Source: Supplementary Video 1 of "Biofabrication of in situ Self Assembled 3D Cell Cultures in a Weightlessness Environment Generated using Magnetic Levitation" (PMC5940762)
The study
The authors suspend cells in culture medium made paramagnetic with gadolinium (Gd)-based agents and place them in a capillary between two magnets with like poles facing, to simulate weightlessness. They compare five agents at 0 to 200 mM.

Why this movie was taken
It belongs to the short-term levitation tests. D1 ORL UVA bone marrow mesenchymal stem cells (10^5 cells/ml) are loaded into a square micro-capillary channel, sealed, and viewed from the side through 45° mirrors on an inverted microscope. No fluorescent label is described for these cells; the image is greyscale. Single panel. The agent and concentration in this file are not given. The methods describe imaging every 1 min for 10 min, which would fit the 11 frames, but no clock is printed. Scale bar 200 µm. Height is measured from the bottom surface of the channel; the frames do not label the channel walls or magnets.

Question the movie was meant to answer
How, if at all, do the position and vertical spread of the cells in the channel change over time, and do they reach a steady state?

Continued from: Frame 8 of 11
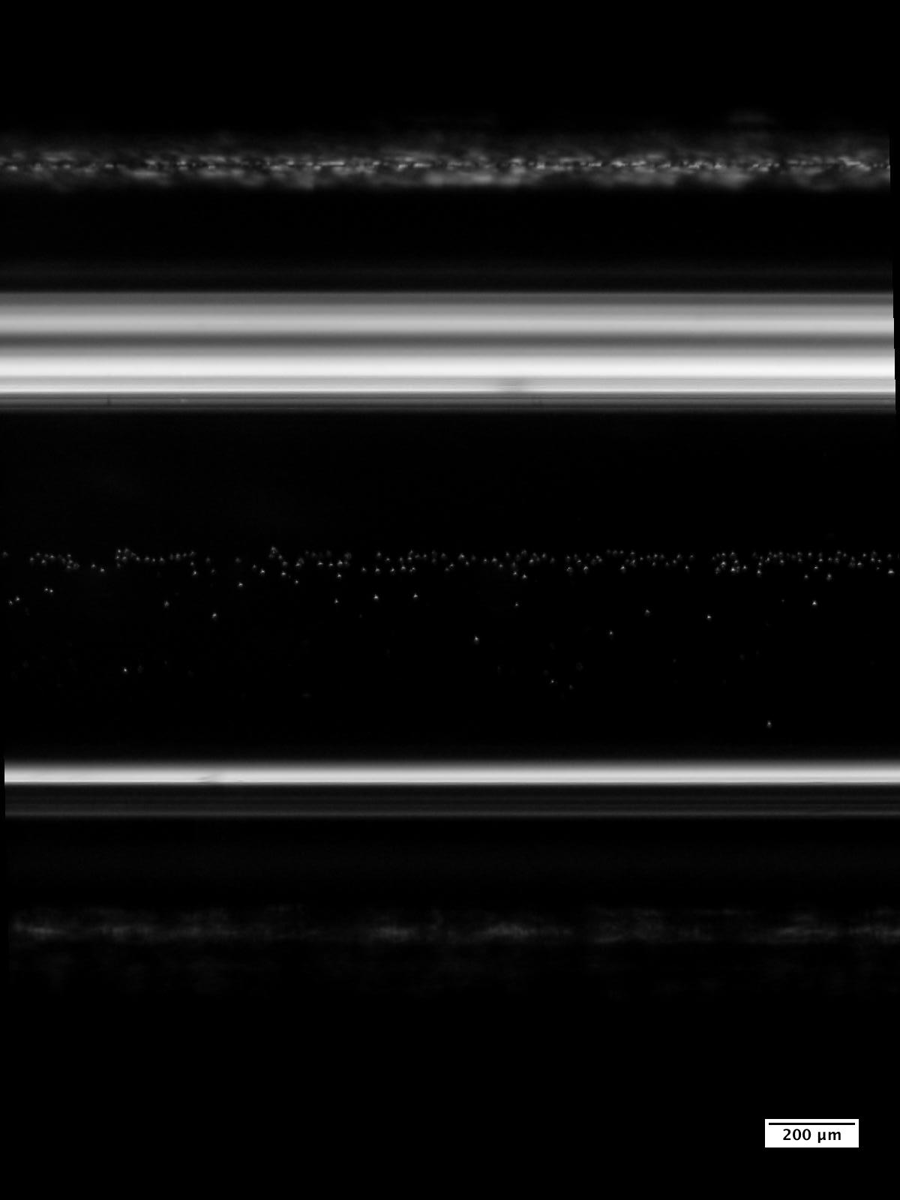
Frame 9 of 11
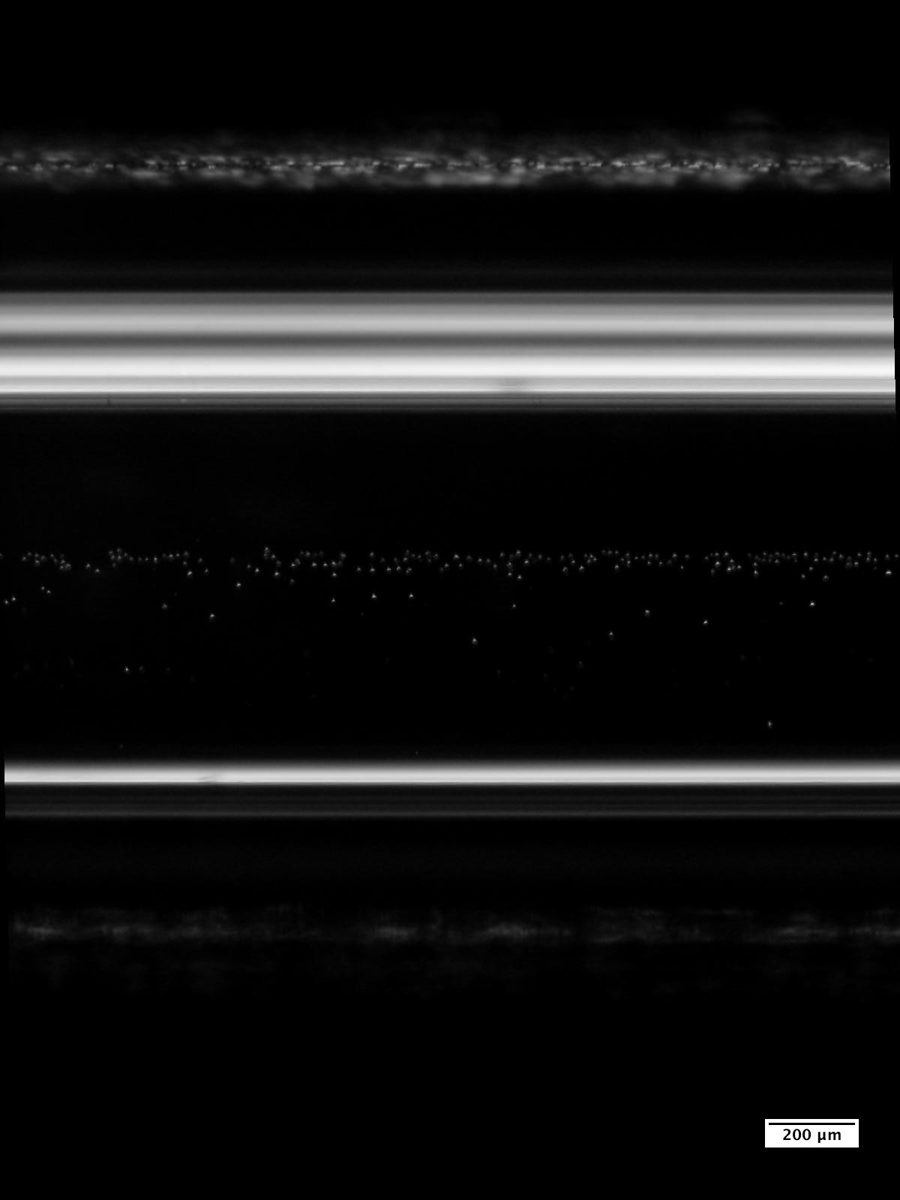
The trap now holds nearly all the bright cells in a steady vertical state, with the main layer unchanged in height and depth. The lowest bright cell is level for a second interval, and another deep cell also keeps its height. Holding still this long well above the floor strengthens the case that these cells have stable, dense-cell set-points.

Most bright stragglers move 5 µm or less, but one below the layer sinks about 10 µm, the same cell that fell by a similar amount in the last interval. It is the cell that first rose to a level, held there and only then began to fall, so it looks less like late relaxation and more like a set-point that has moved down, perhaps through density gain or Gd entry; neither is measured.

The faint particles midway to the floor keep adjusting, several falling about 10–16 µm, so this sparse population has not settled. One that was briefly bright in the last frame is faint again, probably by turning or drifting through focus. Two other faint ones appear near the floor; they may be debris, and are not clear evidence of new sinking.

The layer is still carried sideways about 12 µm, mid-depth cells by less, and the deepest cells barely at all.

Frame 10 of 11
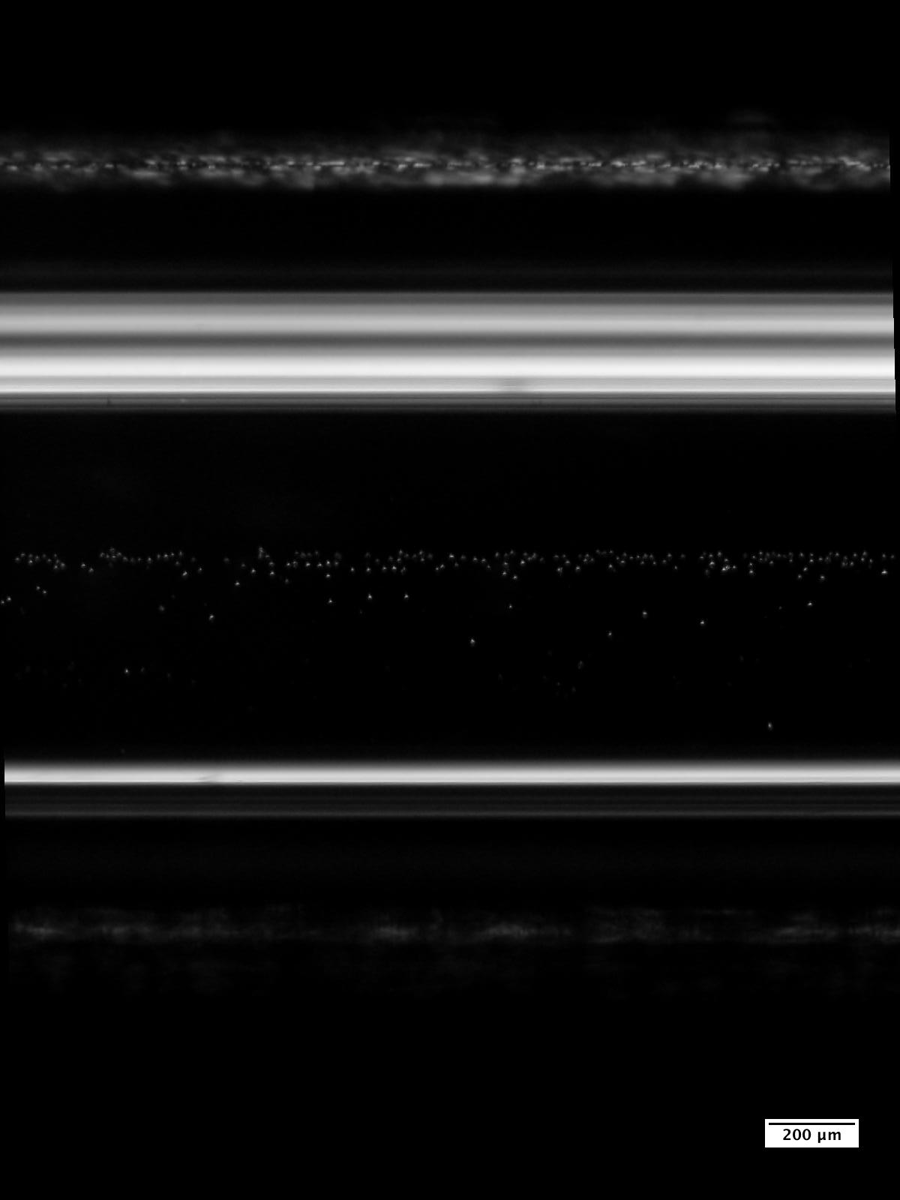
The trapped cells stay in a steady vertical state, with the main layer again unchanged in height and depth. The lowest bright cell and the other bright deep cell are each at most about 5 µm lower, so their low set-points still look stable on this timescale.

Nearly all bright stragglers move about 5 µm or less. The cell that fell about 10 µm in each of the last two intervals has now almost stopped, so whatever lowered its set-point did not go on lowering it. A dimmer one just below the layer falls about 10 µm, and a few faint particles deeper down fall by up to about 13 µm, so slow descent persists in a minority.

Near the floor, one of the two faint particles drops roughly 10 µm and the other is no longer visible. At least one was therefore sinking, which the last note left open. It is probably dense debris or a damaged cell that the trap supports poorly, but its identity is not shown.

The layer drifts sideways about 9–15 µm, mid-depth cells less and the deepest bright cells hardly at all, again fitting height-dependent flow around cells held in height.

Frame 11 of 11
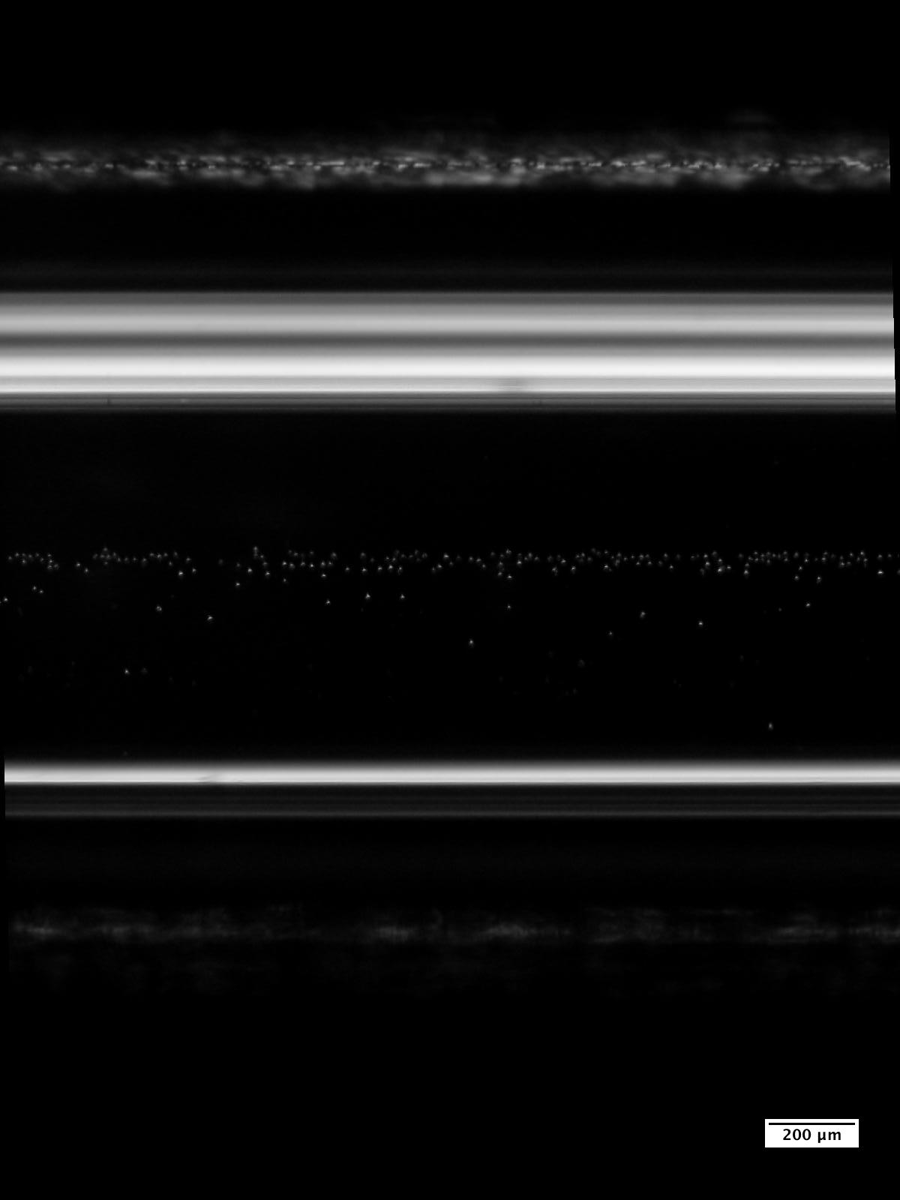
The magnetic trap ends the movie holding the cells in a steady vertical distribution. The main layer keeps its height and depth, and the bright stragglers, including the deep cells, stay within about 3–5 µm vertically. The lowest cell is level again, so the small drop suggested last time was not the start of renewed sinking.

Across the movie, most cells focused within the first one or two intervals, while the lowest bright cell took until about frame 8. The remaining bright tail therefore probably reflects stable differences in density, or in Gd exclusion, between cells. The faint particles have mostly gathered into a second, sparse band about 210–300 µm above the floor, roughly half the height of the main layer. Some still sink by up to about 9 µm, so this band is not quite settled. Because particle size alters arrival time more than final height in such traps (PMC4550410), a separate level suggests denser material or weaker magnetic contrast, perhaps cell fragments. The faint particle near the floor sinks perhaps another 5 µm, still consistent with poorly supported debris or a damaged cell.

Layer cells drift sideways together by about 9–15 µm, mid-depth cells by less, and the deepest hardly at all. Neighbours largely keep their spacing, with no clear clustering, so individual cells are still carried along the channel without disturbing their height.

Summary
The gadolinium agent makes the medium paramagnetic, so the field pushes the diamagnetic stem cells toward the weak-field zone between the magnets. Each cell settles where that push cancels its effective weight, so its height reflects its density and its magnetic contrast with the medium. Positioning needs no motility. With no printed clock, I assume one frame per minute; focusing in minutes fits beads in a similar trap (about 1–6 min, PMC4550410).

Focusing had begun by frame 1 (0 min), when the main layer was about 150 µm deep. By frame 2 (1 min) cells had converged from above and below into a layer about 70 µm deep, while a few denser cells sank out of it. The layer then stayed about 460–510 µm above the floor, depending on which edge of the bright floor line is the glass. A sparse tail remained below. From frame 2 its lowest bright cell sank by about 100, 70, 35, 20 and 10 µm per interval, then almost stopped by frame 8 (7 min), still some 90–140 µm above the floor. Layer cells were carried sideways, about 5 µm in the first interval and about 12 µm per frame later, without losing height.

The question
The cells focus quickly, mostly between frames 1 and 2, and the main layer is steady in height and depth from about frame 3 (2 min). Its vertical spread roughly halves. The sparse tail adjusts for longer: large descents of bright cells end by frames 8–10, and some cells still creep downward by a few µm per frame. A sparse population of faint particles is slower still and not quite settled at the end. For the main layer, the movie answers the question clearly: compare frame 1 with frames 4, 6, 9 and 11. For individual cells and faint particles it answers only partly. It cannot compare agents or concentrations, or show viability.

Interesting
1. One cell just below the layer rose nearly 30 µm, held level to frame 3, then sank about 85 µm by frame 9 and nearly stopped. Rising and then sinking is hard to explain by a fixed set-point, so its density or gadolinium exclusion may have changed. The path is fairly certain, the cause is not. Tracking with a membrane-impermeant dye would test it.

2. Faint particles gather from above and below into a second sparse band about 210–300 µm above the floor, relaxing two to three times more slowly than most bright cells. Slow approach suggests small size and the lower level suggests denser material, perhaps fragments. The band is fairly certain, its identity is not; the study's longer recording shows a similar lower band of small particles. Membrane and DNA stains would identify them.

3. The bright tail extends only downward, and several tail cells sink about 10–25 µm from frame 4 to 11 while the layer stays level. Some are visibly slowing, so part is late relaxation of a dense subset; slow gadolinium entry could add to it. Sorting by height, with viability stains and intracellular gadolinium measurement, would separate these.

4. The sideways drift may be weak flow, since the deepest cells moved slightly the other way. A magnetic gradient along the channel is an alternative, because in the longer recording the layer cells collect toward one stretch of the channel over hours. Tracking non-magnetic tracer dye or repeating without magnets would test this. One mid-depth cell hardly drifts while another at similar height moves about 30 µm; it may touch a side wall (low confidence).

